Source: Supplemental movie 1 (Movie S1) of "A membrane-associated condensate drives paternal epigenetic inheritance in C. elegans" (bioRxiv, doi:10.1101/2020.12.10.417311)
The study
The authors work on small-RNA-based inheritance through sperm in the nematode C. elegans. They study the Argonaute protein WAGO-3, which binds small RNAs, and the protein PEI-1 during sperm formation.

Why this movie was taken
It is part of the description of the physical properties of cytoplasmic granules that the authors call PEI granules, followed here through WAGO-3. It shows one living spermatocyte dissected from a male, in buffer, with no mutation or drug treatment mentioned. The single grey channel is GFP::3xFLAG::WAGO-3, tagged at its own gene; brighter means more tagged WAGO-3. No DNA, membrane or organelle marker is shown. Each frame is a maximum intensity projection of a spinning disk confocal stack, so depth is flattened. One panel, 13 frames, with a printed clock from 0 to 60 min (about 5 min per frame if evenly spaced). Scale bar 4 µm.

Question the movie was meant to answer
How does the WAGO-3 signal in the cell behave over an hour, in position, shape and number of bright spots?

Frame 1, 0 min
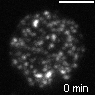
This cell is a male germ cell on its way to making sperm, and it holds most of its visible WAGO-3 in cytoplasmic granules rather than spread through the cytosol. Roughly 70-80 foci, the smaller ones just under half a micrometre across, fill a cell about 9 µm wide, with only weak haze between them. WAGO-3 is an Argonaute that carries small RNAs used in gene silencing. Its problem here is retention: *C. elegans* spermatocytes divide meiotically and then shed their ribosomes, nearly all their actin and most of their tubulin into a residual body (PMC6485759). Being held in granules, with PEI-1, could keep WAGO-3 on the side that becomes sperm, and losing PEI-1 does send much of it into the residual body (PMC12373942).

The hour ahead tests the material of these granules. Liquid-like droplets that meet should fuse and round up, leaving fewer, larger bodies; more solid or anchored granules should keep their shapes, neighbours and number.

At the start, WAGO-3 is unequally shared: a few granules near the periphery are far brighter and somewhat elongated, while most are dim and many sit in clusters. The elongated ones may be non-spherical granules or neighbours overlapping in the projection. Darker interior patches probably mark the nucleus or organelles that exclude WAGO-3, but nothing here labels them.

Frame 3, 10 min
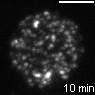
The spermatocyte is keeping its WAGO-3 granules almost where they were, which argues that they are held in place. Over 10 minutes the recognisable granules keep their neighbours and shift by only about 0.1 µm. Part of that is shared by the whole array, as if the cell turned by about half a degree, and what remains, about 0.05 µm, is barely more than the uncertainty in locating a granule. A half-micrometre body diffusing freely in fluid cytoplasm would usually wander micrometres in that time. Probably the granules are tethered to organelles or caged between them; mitochondria and fibrous body-membranous organelles are candidates, though none is labelled here.

Close neighbours also stay separate: a bright granule and its dimmer partner at the cell edge, about 0.7 µm apart, move slightly together without merging. The brightest granules remain elongated, so I see no rounding, although overlap in the projection could still explain their shape. One dim granule now lies closer against an elongated bright one, but this does not establish fusion. Lack of contact could also prevent fusion of liquid droplets, so immobility alone does not prove solidity.

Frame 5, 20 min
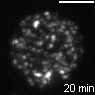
The spermatocyte still holds its WAGO-3 granules in a nearly fixed arrangement, so the confinement seen earlier has now lasted 20 minutes. The three interior granules keep their triangle, and the bright granule and its dimmer partner at the cell edge remain separate despite lying less than a micrometre apart.

Shape now says more than position. The brightest granules stay clearly elongated, about 0.7 µm long and 0.4-0.5 µm wide at half their brightness. Fusing P granules of comparable or larger size in *C. elegans* embryos can return to a nearly round shape in about 25 seconds (PMC4296509). If each elongated body here is a single granule, its material is probably viscous, gel-like or moulded by neighbouring organelles; stably overlapping granules remain possible.

One two-lobed granule looks smoother, and some dim clusters are less clearly divided, but their outlines vary between time points, so slight rotation or changing overlap explains this as well as fusion. WAGO-3 shows no clear coarsening into fewer, larger bodies and no obvious release into the cytosol.

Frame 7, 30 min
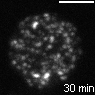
The granules are carried along by the cell rather than moving through it. Between 20 and 30 minutes nearly all foci shift about 0.2 µm the same way, and the whole array turns by about half a degree. Once this shared movement is discounted, the interior triangle and the bright trio near the periphery barely rearrange. The granules therefore probably sit in a connected, slowly relaxing cytoplasm, tethered to or caged by its organelles.

That cytoplasm is also drawing in slightly. Distances across the array are now about 2.5-3% shorter than at the start, equally along both axes, so neighbours stay in proportion. Slow loss of cell volume would do this; rolling alone would not be expected to shorten both axes alike.

The bright granule at the edge dims and broadens, but its partner stays distinct, so it has not fused. Several interior foci also weaken, total WAGO-3 signal has fallen by about a tenth since the start, and the cytosolic haze does not rise, so bleaching, with some change in focus, explains this better than dissolution into the cytosol. A dim cluster now shows a sharper focus, but slight rotation could produce that. The brightest granules are still elongated after half an hour.

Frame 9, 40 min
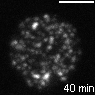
The spermatocyte's WAGO-3 granules still neither mix nor coarsen, and the arrangement has now held for 40 minutes. Most recognisable foci share a displacement of only about 0.1 µm, smaller than in the previous interval; within it, the interior triangle keeps its geometry and the edge pair keeps its gap. This fits tethered or caged granules riding with the cell, whose array has contracted by another half to one per cent.

The brighter granule of that edge pair, which had dimmed and broadened by 30 minutes, is more compact at 40 but has not regained its brightness: its peak is no higher than at 30 minutes. A change in focus or orientation can explain the change in outline, while the lasting loss keeps pace with a gradual fading across the cell, about 17% since the start. That pattern suits bleaching better than WAGO-3 leaving one granule, although slow loss of the protein cannot be excluded.

The brightest granules remain elongated, and two now look faintly lobed. Some may therefore be closely apposed granules that have not coalesced, which would also explain why they never round up. One dim cluster near the cell edge has blurred into a smoother patch, but its outline has fluctuated before, so I would not call this fusion.

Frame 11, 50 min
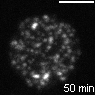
The spermatocyte keeps its WAGO-3 in separate, non-coarsening granules through 50 minutes. Recognisable foci shift by only about 0.1 µm, slightly more on one side. No turn accounts for that difference over this interval; it fits a small shared drift plus a further contraction of about half to one per cent, which brings the total to about 4% along both axes. The interior triangle stays recognisable, the edge pair keeps its spacing and the brightest granules stay elongated, so the contraction packs granules together without making them merge.

The dim cluster that blurred into a smooth patch at 40 minutes shows separate foci again by 45 and is still grainy at 50. Coalesced droplets would not be expected to divide again so readily, so the blur was probably a change in overlap or focus, which supports leaving it out as fusion. The faint lobes in the bright granules also vary and cannot settle whether each is one body or two.

The distribution shows no division or sweep of granules to one side over these 50 minutes. Their stability is therefore being tested in a quiet cell, not during the sorting of cytoplasm into the residual body.

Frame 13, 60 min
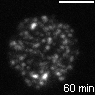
The spermatocyte ends the hour with its WAGO-3 still parcelled into separate granules that hardly move among themselves. Most recognisable foci shift together by about 0.1-0.2 µm over these 10 minutes, and the interior triangle and edge pair keep their spacing. The brightest granules remain elongated. One interior granule looks rounder because it loses a faint tail that was clear at 50 and 55 minutes but much weaker at 30; a feature that comes and goes suggests passing overlap or a small turn rather than surface-tension relaxation.

Over the full hour I see no convincing fusion or fission, and no clear coarsening or dispersal, though dim foci closer than about half a micrometre cannot be counted reliably. Two slow changes run beneath this. The array contracts by about 5% along both axes, and total WAGO-3 signal fades by about a quarter without the haze rising, probably mostly through bleaching.

This argues against freely moving, readily coalescing droplets and favours gel-like granules, tethering or caging by organelles, or both. It does not show whether WAGO-3 molecules exchange within granules or with the cytosol; photobleaching recovery would test that. Nor does stillness prove a healthy state: a dissected cell that is losing volume or low on ATP could also have stiffened cytoplasm.

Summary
The spermatocyte concentrates its visible WAGO-3 in roughly 70-80 resolvable cytoplasmic granules, with only weak haze between them. This small-RNA-binding Argonaute must stay with the future sperm while much of the cytoplasm is shed, and PEI granules help retain it (PMC12373942). That sorting does not occur here; the cell neither divides nor sweeps granules to one side in 60 minutes.

Through 10 and 20 minutes the granules keep their neighbours, and the brightest stay elongated. Between 20 and 30 minutes they shift together by about 0.2 µm. A granule at the edge dims and broadens by 30 minutes; its outline sharpens later, but its brightness is no higher at 40 and keeps falling with the rest of the cell. A dim cluster blurs at 40 and separates by 45, probably through overlap or focus. By 60 minutes the edge pair is still separate.

Two slow trends run through the hour. Distances across the array shorten steadily by about 5% along both axes, and total signal falls by about a quarter. The cytosolic haze does not rise, so the fading is probably mostly bleaching rather than granules dissolving. Neighbour relations survive both, as expected if granules are tethered, caged or gel-like.

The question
WAGO-3 granules hardly move relative to their neighbours. Most travel about 0.3-0.7 µm over the hour, but once the shared drift, a turn of about one degree and the 5% contraction are removed, the typical granule has strayed by only about 0.1 µm. The brightest remain recognisable and elongated, and I see no convincing fusion, fission, coarsening or dispersal. The frames at 0, 20, 30, 50 and 60 minutes show this best through the edge pair, the interior trio and the bright peripheral granules.

The movie answers position clearly, shape partly, and number only partly. The count of resolved foci drifts from about 75-80 to about 70, partly because crowding and fading hide neighbours, and dim foci closer than about half a micrometre cannot be separated. It argues against freely moving, readily fusing droplets. It cannot separate gel-like material from confinement, or show whether WAGO-3 exchanges. It is one dissected cell. In the study's companion movie of a spermatocyte lacking SPE-10, WAGO-3 sits in fewer, larger, irregular bodies that also keep their places and shapes for an hour.

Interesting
1. The granule array contracts evenly: both axes shorten by about 5% between 0 and 60 minutes, at a nearly steady rate and by the same proportion for near and distant granules. The cell is probably losing volume or rounding up; rolling should not shorten both axes alike. The cell lacking SPE-10 shortens by roughly 4%, though with few granules to track, so this may belong to dissected cells in buffer rather than to the granules. I am confident of the shortening, not its cause. A membrane marker, three-dimensional tracking and buffers of different osmolarity would test this.

2. A granule-poor pocket about 1 µm wide, bordered by granules near one side of the cell, persists from 0 to 60 minutes. An organelle or chromatin may exclude WAGO-3 and help cage granules. The pocket is clear; its identity is a guess. In a companion stack of another spermatocyte, mitochondria crowd the cytoplasm between PEI-1 foci, so they are one candidate. DNA, mitochondrial and membranous-organelle markers, then electron microscopy, would test this.

3. The few brightest granules stay much brighter than the rest without visibly growing at their neighbours' expense. WAGO-3 may exchange slowly, or exchange may be balanced; bright granules could also be unresolved clusters. I am moderately sure of the persistence, because the brightest are saturated at their centres, which would hide a small gain or loss. Photobleaching of single granules and super-resolution imaging would help.

